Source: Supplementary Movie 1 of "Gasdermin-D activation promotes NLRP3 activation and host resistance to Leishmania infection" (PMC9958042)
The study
The authors infect mouse bone marrow-derived macrophages with Leishmania parasites and ask what the pore-forming protein Gasdermin-D does during infection, including whether the plasma membrane becomes permeable and whether the host cells die.

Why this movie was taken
It is the uninfected control for two companion movies, one of macrophages treated with nigericin (a bacterial toxin used as a positive control for inflammasome activation and pore formation) and one of macrophages infected with L. amazonensis. The cells here are wild-type C57BL/6 macrophages, pretreated for 4 h with LPS (100 ng/mL) and left uninfected. Grey is phase contrast. Red is propidium iodide (5 µg/ml, present in the medium throughout), a dye that enters only cells whose membrane is permeable and then stains nucleic acids. Single panel, 40x objective, one image every 10 min for 20 h; the clock at top left runs from 00:00:00 to 20:00:00 (h:min:s). No scale bar is shown in the frames.

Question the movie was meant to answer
Without parasites or toxin, do LPS-primed macrophages take up propidium iodide over 20 h, and if so, how many cells, when and how strongly?

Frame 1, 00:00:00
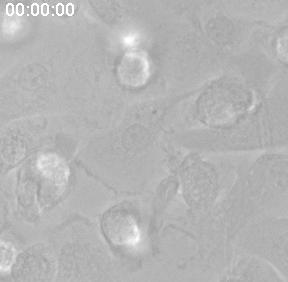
These bone marrow-derived macrophages are LPS-primed and, by their form, alive and attached. Most have spread into thin, adherent sheets with broad margins, fine processes and faintly visible round nuclei, the shape of macrophages gripping and exploring a substrate. No propidium iodide signal appears, although the dye surrounds every cell, but this early its absence cannot show that membranes are sealed: both companion movies also show none until 01:50, when a nigericin-treated cell appears already strongly stained, so dye is probably not displayed yet. A few cells are rounder and bright in phase because they are thicker; they could be loosely attached, resting on neighbours or starting to detach.

From other work, LPS acts through TLR4 and NF-κB to raise NLRP3 and pro-IL-1β. This primes the inflammasome without normally firing it. Gasdermin-D stays autoinhibited until a protease, typically caspase-1 or caspase-11, releases its N-terminal fragment, which assembles plasma membrane pores. Such pores can admit propidium iodide, and cells may clear them and recover or go on to lyse (PMC12501301). Dye entry therefore reports permeability, not Gasdermin-D specifically, since other kinds of death also let it in.

With neither toxin nor parasite as a second trigger, the next 20 h will test whether priming and culture alone breach these membranes, setting the background for the companion movies.

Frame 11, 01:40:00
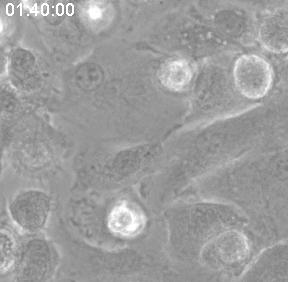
The macrophages actively remodel their shape and position, as living, attached cells do. No propidium iodide signal appears over these 100 min, but the companion movies show none in this period either, so it does not yet tell whether LPS priming has let dye in. The broad, flat cell near the top of the field carries its nucleus steadily sideways while cells at the lower left stay nearly in place, so this is migration rather than stage drift. Its nucleus remains round with distinct nucleoli. Neighbouring cells redraw their margins within tens of minutes, probably through actin-driven protrusion and myosin-driven retraction.

The bright, rounded cells wander and change outline, sometimes appearing lobed. Their mobility supports loosely attached living cells, probably moving over flatter neighbours. At the upper right, one cell spreads thin by 00:50, then a compact oval cell stands there by 01:00; it may have contracted, or another cell may have crawled over it, since a separate nucleus shows in the thin sheet beside it. The stronger contrast at 01:40 is partly optical, so it does not itself indicate a change in cell state.

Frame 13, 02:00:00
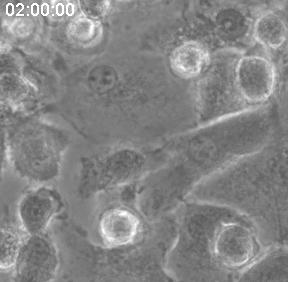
The macrophages keep moving and reshaping behind membranes that exclude dye: no propidium iodide signal appears in any nucleus at 01:50 or 02:00. These are the first frames where that absence carries weight, because both companion movies show dye from 01:50; a cell lastingly permeabilised in the first two hours should have been stained by now. The broad flat cell carries its round nucleus onward in the same direction, with distinct nucleoli and no shrinkage or condensation.

The spindle-shaped cell just below it pulls one end in to a ragged, blunt edge, probably as adhesions release and actomyosin contracts. In the lower-left pair, the upper cell narrows by 01:50 and has a curled, dark flap along one side by 02:00. This is probably an actin-driven ruffle, which in macrophages can feed macropinocytosis, though no vesicle can be followed inward here.

The rounded cells stay mobile. The one between the flat cell and its compact neighbour shifts toward the top of the field, and the lower central one moves and loses its lobed outline. Such reversible reshaping without dye argues against lytic swelling. Sharper rims and newly visible nuclei may partly reflect focus.

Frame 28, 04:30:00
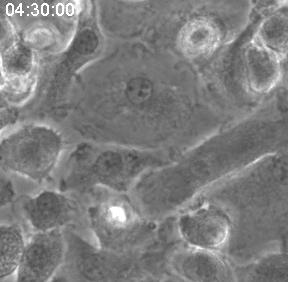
The macrophages continue to crawl and ruffle with no propidium iodide signal through 04:30, so their membranes remain sealed by this measure. The broad flat cell moves its nucleus mostly between 02:20 and 03:20, then nearly stalls, suggesting intermittent migration. Beside its upper-left margin, a neighbour sends a narrow process into the gap by 03:20, fans out a ruffled tip at 03:40, then flattens alongside it. This sequence fits actin-driven protrusion followed by new adhesion.

The spindle cell's ragged end has pushed outward again from 02:10 and its nucleus has shifted toward it, so that end is probably a ruffling front whose retraction at 02:00 was brief.

At the lower right, a spread cell withdraws its ragged margin by 02:50, and two more compact cells lie there at the end. The lower-central rounded cell now shows a small, intensely phase-bright core within a thin sheet. It may be flattening, or condensing over a neighbour; without dye, lysis is unsupported, though early apoptosis cannot be excluded.

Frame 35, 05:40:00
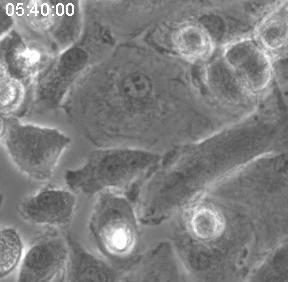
The macrophages keep reshaping over tens of minutes while excluding propidium iodide; the brilliant spots are thick, phase-bright bodies, not dye-filled nuclei. The lower-central cell weakens the early apoptosis reading I left open: its bright core disperses into a ruffled sheet at 04:40, re-forms by 04:50, opens into a hook at 05:30 with a nucleus visible beside it, then sits at one end of a contracted oval body. Apoptotic condensation would not normally reverse like this, so repeated bunching and relaxing is likelier, either of this cell or of a rounded cell riding on it.

The compact cell to its right stretches into a spindle with one ruffled edge by 04:50, then rounds into a ring by 05:10, probably through adhesion release and cortical contraction. At the left, a rounded cell puts out angular corners between 05:30 and 05:40, the reverse transition. The long diagonal cell ruffles at its lower tip, while the broad flat cell's nucleus remains nearly stalled.

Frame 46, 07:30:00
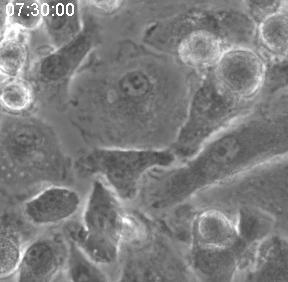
The macrophages continue switching between compact and spread forms without any propidium iodide signal, so detectable membrane breach is still absent at 07:30. The angular cell at the left completes the spreading that began at 05:40 quickly: its corners are still sharp at 06:00, but by 06:10 it is a broad sheet with a clear nucleus and nucleoli and stays so, probably through actin-driven protrusion and new adhesions.

The broad flat cell's nucleus stays nearly stalled, but its right margin draws in while a dark neighbour wedges down beside it from about 06:40. Pale round bodies are clear near its nucleus by 06:40. They could be macropinosomes, since its lower-left margin ruffles, but their uptake is not visible.

The lower-central bright core persists until 07:20, then by 07:30 only a weak patch lies beside a dark, pointed spindle. This sideways separation within one frame favours a rounded cell riding on another, now flattening or moving off, although one cell reshaping remains possible.

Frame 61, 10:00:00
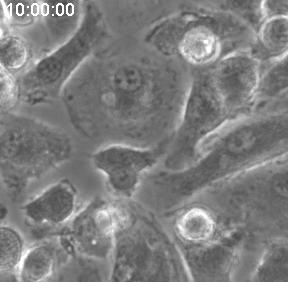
At the midpoint of the movie, the macrophages still exclude propidium iodide, with no stained nucleus through 10:00, so priming and this length of culture have caused no detectable membrane breach here. The triangular cell below the broad flat cell pulls in its right arm, which is reduced to a ruffled stump by 08:40, rounds to an oval by 09:40, then pushes out corners and a lower lobe by 10:00. This fits adhesion release and actomyosin contraction followed by new protrusion. The dark wedged neighbour has meanwhile extended its tip into the space that arm left.

The large rounded cell at the upper right becomes angular by 08:00 and has flattened by 10:00, again showing that rounding need not mean dying.

The lower-central brightness resolves into a round body bulging from the dark cell's edge at 07:40. It then dims and flares at 08:40 and 09:30, often as a rounded outline straddling the border between two flat cells, with the border line still visible across it. This supports a rounded cell riding on both, though a thick fold at their overlap is not excluded.

Pale bodies on both sides of the flat cell's nucleus are clear at 10:00, probably longer-lived vacuoles.

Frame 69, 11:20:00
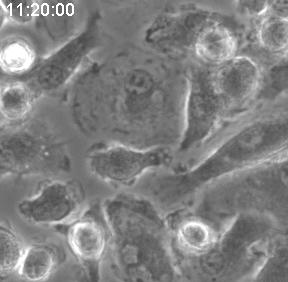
The macrophages still exclude propidium iodide through 11:20, even as some thicken and contract sharply. The lower-central cell throws a dark, ruffled front toward the triangular cell at 10:10 beside a brilliant round body with a complete halo, which still sits at the cell border at 10:20. The cell then narrows by 10:40 into a column with brightness capping one end, and by 11:20 a round body stands there with thin processes above and below. The complete outline fits a separate rider at first, while the capped column fits one cell bunching its own thick body; the two cannot be separated here. Cortical actomyosin contraction is the likely driver of the shape change.

The triangular cell's lower lobe comes and goes, then its right arm regrows with a knobbly tip. The dark wedged neighbour draws its tip back, so its advance was temporary; both look like exploratory protrusions.

At the upper left, intense phase brightness appears over a rounded cell between 11:10 and 11:20; it may have rounded further, or a thick neighbour may have moved onto it. Without dye, lysis is unsupported. In the broad flat cell, the pale bodies on both sides of the nucleus persist, the left-hand one only faintly at 11:20.

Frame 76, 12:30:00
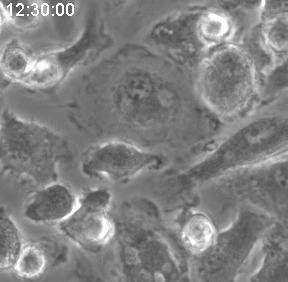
The macrophages still exclude propidium iodide through 12:30, while their edges extend and collapse within one or two frames. The lower-central cell appears to push a long, ragged ruffle beneath the triangular cell at 12:00 and loses it by 12:10, probably through actin assembly without lasting adhesion. The triangular cell drops a lower lobe at 11:30, contracts to an oval by 11:40, then is elongated again by 12:30.

The rounded cell beside the dark wedge turns angular and flattens against it. By 12:30 one large oval replaces both outlines. The wedge may have been this cell's own lamella, or may lie hidden beneath it; fusion cannot be established. The broad flat cell's right margin advances into the vacated space, consistent with relief from crowding.

At the upper left, the ring-shaped cell reappears at its ordinary brightness by 11:30 with a brilliant body beside it. That body lies over the spindle's nucleus at 11:40, moves off it, leaving the nucleus intact, and lies over it again at 12:30. The flash at 11:20 was therefore probably one mobile, thick cell passing over another, not a cell rounding to die. The flat cell keeps both pale bodies.

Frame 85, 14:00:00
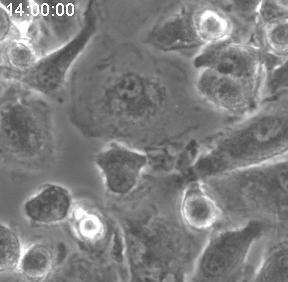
The macrophages still exclude propidium iodide through 14:00, so the cycles of rounding and spreading continue without detectable membrane breach. At the upper right, the large oval resolves into two bodies, with a curved boundary by 12:40 and a separate pointed upper cell at 14:00. This supports temporary overlap, with the dark wedge hidden against its neighbour, and weakens fusion; division is possible, but no mitotic figure is visible.

The triangular cell contracts by 12:40, drops a lower lobe by 13:00, extends a knob to the right at 13:30-13:40, and is compact again at 14:00. Such short-lived protrusions fit actin assembly without lasting adhesion. Below it, one rounded cell loses its dark front and shrinks to an intensely phase-bright ring; rounding is likely, though early apoptosis cannot be excluded. The rounded cell to its right does the opposite: it dims at 13:40, then reaches the diagonal cell's tip as a teardrop.

At the upper left, the bright body moves off the spindle and exposes its intact nucleus, confirming overlap.

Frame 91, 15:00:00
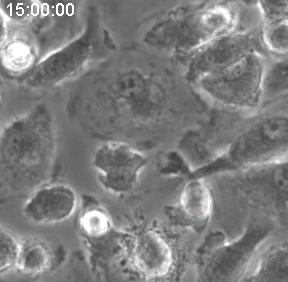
One macrophage abruptly gives up its spread form. The flat cell at the bottom centre still has a broad, ruffled sheet at 14:50, but by 15:00 a thick oval body with a bright rim stands there, ringed by speckled fragments and short strands. Rapid actomyosin contraction that leaves retraction fibres and membrane remnants behind is likely. The reversible roundings seen so far left no such fringe, and in other cell types apoptotic retraction leaves a membranous footprint on the substrate (PMC12528690), so early apoptosis is a real possibility; early lysis and mitotic rounding are others. Its later shape and dye uptake should help separate these. No propidium iodide signal appears in it. A barely perceptible tint, the first in this movie, appears in one spot of the teardrop cell at 14:40 and 15:00 but not at 14:50; it is too weak to call permeability.

The bright ring cell loosens at 14:10, sits within a thin skirt at 14:40-14:50, then compacts again, which weakens the early apoptosis reading for that cell. The triangular cell elongates, contracts and re-ruffles as before. At the upper right the two bodies persist with a straight shared border, further weakening fusion.

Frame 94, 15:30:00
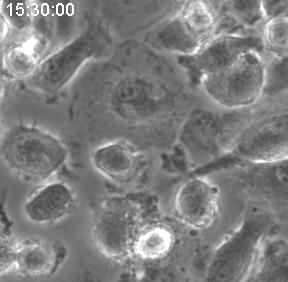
Two neighbouring macrophages swap forms while still excluding propidium iodide. The bright ring cell has gone from its place by 15:10, where a thin sheet with a visible nucleus now lies. By 15:20 this sheet carries a long, narrow ruffle along its upper edge. Rapid respreading is likeliest and further weakens the early apoptosis reading for the ring cell, although the cells could have exchanged places between frames.

The abruptly contracted cell compacts into a brilliant ring, briefly pointed at 15:20, with granular remnants still around it. It shows no swelling ghost and no dye, which argues against lysis; contraction by cortical actomyosin fits, alone or as part of early apoptosis, and no chromosome plate supports mitosis.

The teardrop cell stretches into an angular, spread form at 15:20 and rounds again by 15:30, without detectable dye at 15:10-15:30. Its earlier tint has therefore not grown into steady entry, though whether it was slight permeability or dye-bound material stays open. The left-hand broad cell also draws in to an oval, leaving fine strands that are probably retraction fibres.

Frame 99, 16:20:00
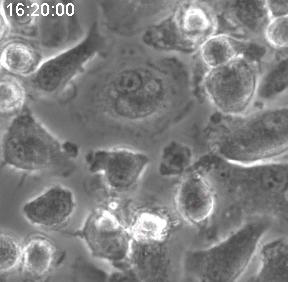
The macrophages show no strong nuclear propidium iodide signal through 16:20, though two cells now deserve watching. The abruptly contracted cell stays brilliant and compact for the whole interval, its rim turning knobbly rather than respreading. Sustained contraction or early apoptosis could explain this, and apoptosis is now more plausible than when the cell first rounded. A trace of tint appears at one side of it at 16:10, fainter at 16:20, and again in the teardrop cell at 16:10-16:20. Both are too faint to establish permeability, but their recurrence in the same cells makes slight dye entry, or dye-bound material, worth following.

Its left-hand neighbour rounds by 15:40-15:50, then respreads with angular corners by 16:20, so contraction remains reversible next door. The triangular cell sends out and withdraws a lower lobe, then a right arm, then a ruffled left one.

The large cell at the right loses its long process between 16:10 and 16:20 and gains a blunt, ruffled end, probably by adhesion release and actomyosin retraction. The upper body of the upper-right pair rounds up, making two cells likelier than one.

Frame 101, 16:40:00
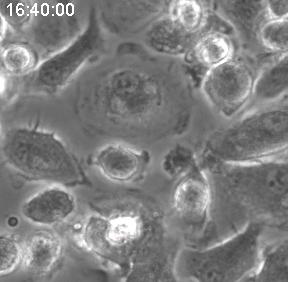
The abruptly contracted macrophage now shifts as a compact body. It stays brilliant and knobbly beside its left-hand neighbour through 16:30, then by 16:40 sits over that neighbour, away from where it rounded. The speckled patch there now looks like a thin, granule-rich sheet, so a flat cell has probably spread over the remnants or lay beneath the contracted cell. The neighbour rounds and then spreads, as a thin sheet with a dark ruffled edge appears above it and widens around the pair. The compact cell has probably lost most of its adhesions and is being pulled or carried. This keeps early apoptosis plausible, and its neighbour could be starting to engulf it, but no enclosing phagocytic cup is resolved.

The teardrop cell rounds at 16:30 with an off-centre patch of faint propidium iodide-like signal, then respreads with an upper process and lower skirt at 16:40, when the patch is no longer detectable. Weak nuclear entry or dye-bound material in a vesicle is possible, but this is not the strong nuclear staining expected of lysis. The dark ruffles above it now appear continuous with its process, so they may be its own leading edge.

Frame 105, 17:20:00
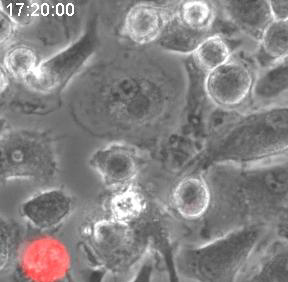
One macrophage now loses its membrane barrier, the first unmistakable permeability in this uninfected field. The rounded cell at the lower left still excludes propidium iodide at 17:00, shows a faint central signal at 17:10, and by 17:20 is strongly stained. Dye therefore floods in within about 20 min, too fast for gradual uptake by endocytosis. Signal fills a disc broader than the earlier cell, suggesting lytic swelling with staining of nucleic acids beyond the nucleus, although glare may exaggerate its size. Gasdermin-D pores could do this, but so could secondary necrosis or another lytic death. Its rounded neighbour at the field edge stays unstained, so lysis has not spread to it.

The teardrop cell's weak, off-centre signal persists from 16:50 without comparable brightening, which fits dye-bound material in a vesicle or very limited entry.

The brilliant knobbly cell excludes strong dye and moves off its neighbour toward the triangular cell, weakening my engulfment suggestion; early apoptosis remains possible.

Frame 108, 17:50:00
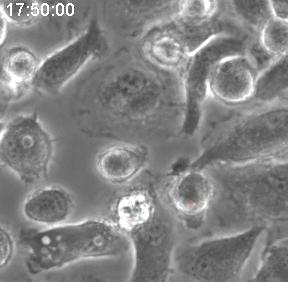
A macrophage reaches the permeable cell as that cell disappears from view. The stained corpse holds its strong propidium iodide signal and broad disc through 17:40, so it shows no sign of resealing. Its neighbour rounds into a bright ring at 17:30, then elongates straight to it by 17:40, with bright beads along their contact. In other systems, dying cells release nucleotides that attract phagocytes, but one approach cannot establish that here.

By 17:50 the corpse is gone and the neighbour covers its place, carrying phase-bright vacuoles at that end. Engulfment, perhaps piecemeal, is tempting, but these vacuoles hold no detectable dye and stained DNA would probably not fade within 10 min. Detachment of the corpse, perhaps after partial uptake, seems likelier.

The brilliant knobbly cell has only a trace of tint, and the teardrop cell's weak patch persists. At the upper right, the smaller rounded cell flattens into a dark, curved sheet around its partner, strengthening the two-cell reading.

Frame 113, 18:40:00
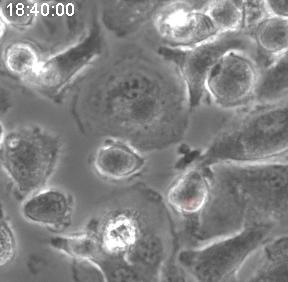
The elongated macrophage that had covered the corpse's place keeps a sealed membrane and shows no sign of carrying stained DNA. Its pale vacuoles fade from view by 18:10 as it contracts, leaving a dark tail. It becomes a bright ring at 18:20, then flattens again by 18:30. With no propidium iodide signal inside it at any stage, detachment of the corpse remains likelier than engulfment.

The brilliant knobbly cell stays compact for the whole interval with only a trace of tint, while the flat cell beside it spreads a broad sheet past it. By 18:40 the body lies within that sheet's outline, close to its nucleus. This reopens the engulfment idea I had weakened, since early apoptotic cells can be taken up intact, but spreading beneath it would look the same.

The teardrop cell's off-centre signal disappears at 18:20, when the cell's lower end spreads, then returns at 18:30-18:40 more than twice as bright as at 17:20-17:40. It remains confined to one end and far below the flooded cell's brightness. The rise makes slow, limited dye entry harder to dismiss, although dye-bound material concentrated as the cell rounds up could look the same.

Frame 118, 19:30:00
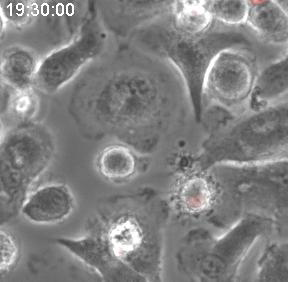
The teardrop macrophage abruptly gives up its attached form, and its weak propidium iodide signal now looks more like part of a failing cell. It still tapers onto the diagonal cell's tip at 19:00, is round by 19:10, turns knobbly at 19:20 and is ringed by dark granules and short strands at 19:30. This resembles the earlier abrupt contraction and the membranous footprint that apoptotic retraction leaves in other cell types (PMC12528690), so actomyosin-driven detachment in early apoptosis is likely. The signal stays confined to one side, without lytic flooding, so limited entry during early death is at least as plausible as dye-bound material in a vesicle.

At the upper-right edge, a second clearly stained body appears faintly at 18:50 and brightens stepwise through 19:30, though the part in view stays below half the flooded cell's brightness. Because it is cut off, new permeability cannot be separated from a stained cell drifting in. Nearby, a brilliant, rounded cell at the top gains a faint central tint from 19:10 and a speckled surround by 19:20, a possible further failing cell.

The brilliant knobbly cell remains compact over its flat neighbour with a faint, one-sided tint, clearest at 19:00, leaving engulfment unresolved. Other cells keep moving unstained; the dark sheet at the upper right draws out a long, tapered process.

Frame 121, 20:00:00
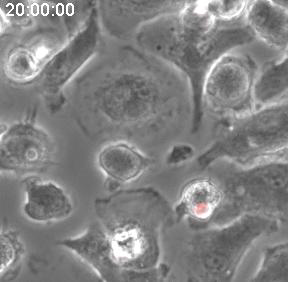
The control ends with most macrophages still excluding dye and active, while a few late cells fail singly. The teardrop cell stays rounded and knobbly; its granular surround largely clears by 19:50, and its propidium iodide signal contracts into a sharper spot about twice as bright as at 19:30, still at one side. That fits dye on condensed nuclear material in a dying cell, or in a vesicle, better than lytic flooding. The brilliant knobbly cell remains compact with at most trace tint as its flat neighbour advances a ruffled edge, so engulfment is unproven.

The stained body at the upper-right edge is gone by 19:40, so it was probably loosely attached or floating. The rounded cell at the top keeps a faint tint, strongest at 19:50. Elsewhere, the small bright cell at the upper left moves beside the spindle, whose lower end puts out a ruffled foot, and the ring cell below the broad flat cell regains corners, all without dye.

Over 20 h, only one cell was seen to flood with dye, after 17 h. Background permeability is low but not zero, and its cause cannot be assigned to Gasdermin-D here.

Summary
LPS-primed macrophages behave as motile, adherent cells whose plasma membranes exclude propidium iodide while their shape is continually rebuilt, probably by actin protrusion, changing adhesions and actomyosin contraction. From other work, priming raises NLRP3 and pro-IL-1β, but Gasdermin-D normally stays autoinhibited without a second trigger. From 01:50, when dye can first be judged, to 14:30, cells crawled, ruffled, overlapped, rounded and respread without detectable dye entry; an angular cell at the left became a broad sheet by 06:10. The broad flat cell remained attached and unstained throughout.

Individual failures came late. One lower cell contracted abruptly at 15:00, left a granular fringe and stayed compact, with only trace dye signal. A rounded lower-left cell went from unstained at 17:00 to strongly stained at 17:20, consistent with lysis, and vanished by 17:50. The teardrop cell, faintly tinted from 14:40, rounded at 19:10, shed a similar fringe and ended with a confined dye spot. Most cells in view finished unstained and still changing shape.

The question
Yes, but rarely and late. One macrophage clearly flooded with dye: unstained at 17:00, faint at 17:10, strong at 17:20 and through 17:40. A second, the teardrop cell, held weak, localised signal, recurrent from 16:10, more than doubling by 18:30 and doubling again by 19:50, yet totalling only about 3% of the flooded cell's; limited entry and dye in a vesicle remain possible. A third, moderately stained body at the upper-right edge (18:50-19:30) may have drifted in. Two further cells, the one that contracted at 15:00 and one at the top from 19:10, showed only traces.

The companions give the scale: about ten flooded cells fill a similar nigericin field by 20 h, while the infected field shows many weak spots and patches but no flooded cell in the frames sampled. Both show no dye at all before 01:50, so the first 100 min here are probably uninformative. The movie answers clearly for this field, but only partly for the population: it shows few cells, some move in and out, and dye entry cannot identify Gasdermin-D pores. Gasdermin-E, for example, contributes to secondary necrosis in drug-treated mouse macrophages (PMC6797504).

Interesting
First, two cells, at 15:00 and 19:20, contracted abruptly and left a granular fringe, unlike the reversible roundings; in other cell types apoptotic retraction leaves such a footprint (PMC12528690). The first stayed compact for 5 h and ended over a spreading neighbour. Early apoptosis is likely (low to moderate confidence), but engulfment is unproven, since overlap would look the same. Annexin V, a caspase-3 reporter and confocal imaging with a membrane label would separate these.

Second, the strongly stained corpse disappeared between 17:40 and 17:50 as a neighbour covered its place. Detachment is likelier than engulfment (moderate confidence), since the neighbour showed no dye. If common, endpoint counts would miss deaths. Tracking labelled nuclei and collecting floating cells would test this.

Third, the teardrop cell's dye stayed at one end for hours while it rounded and respread. Unflooded cells in the nigericin movie show similar weak, one-sided patches. This could be vesicular dye-bound material, perhaps nucleic acid taken up from debris, or slow entry before death (low confidence). Lysosome and DNA labels with confocal imaging would locate it; Gasdermin-D-deficient cells would test whether pores contribute.

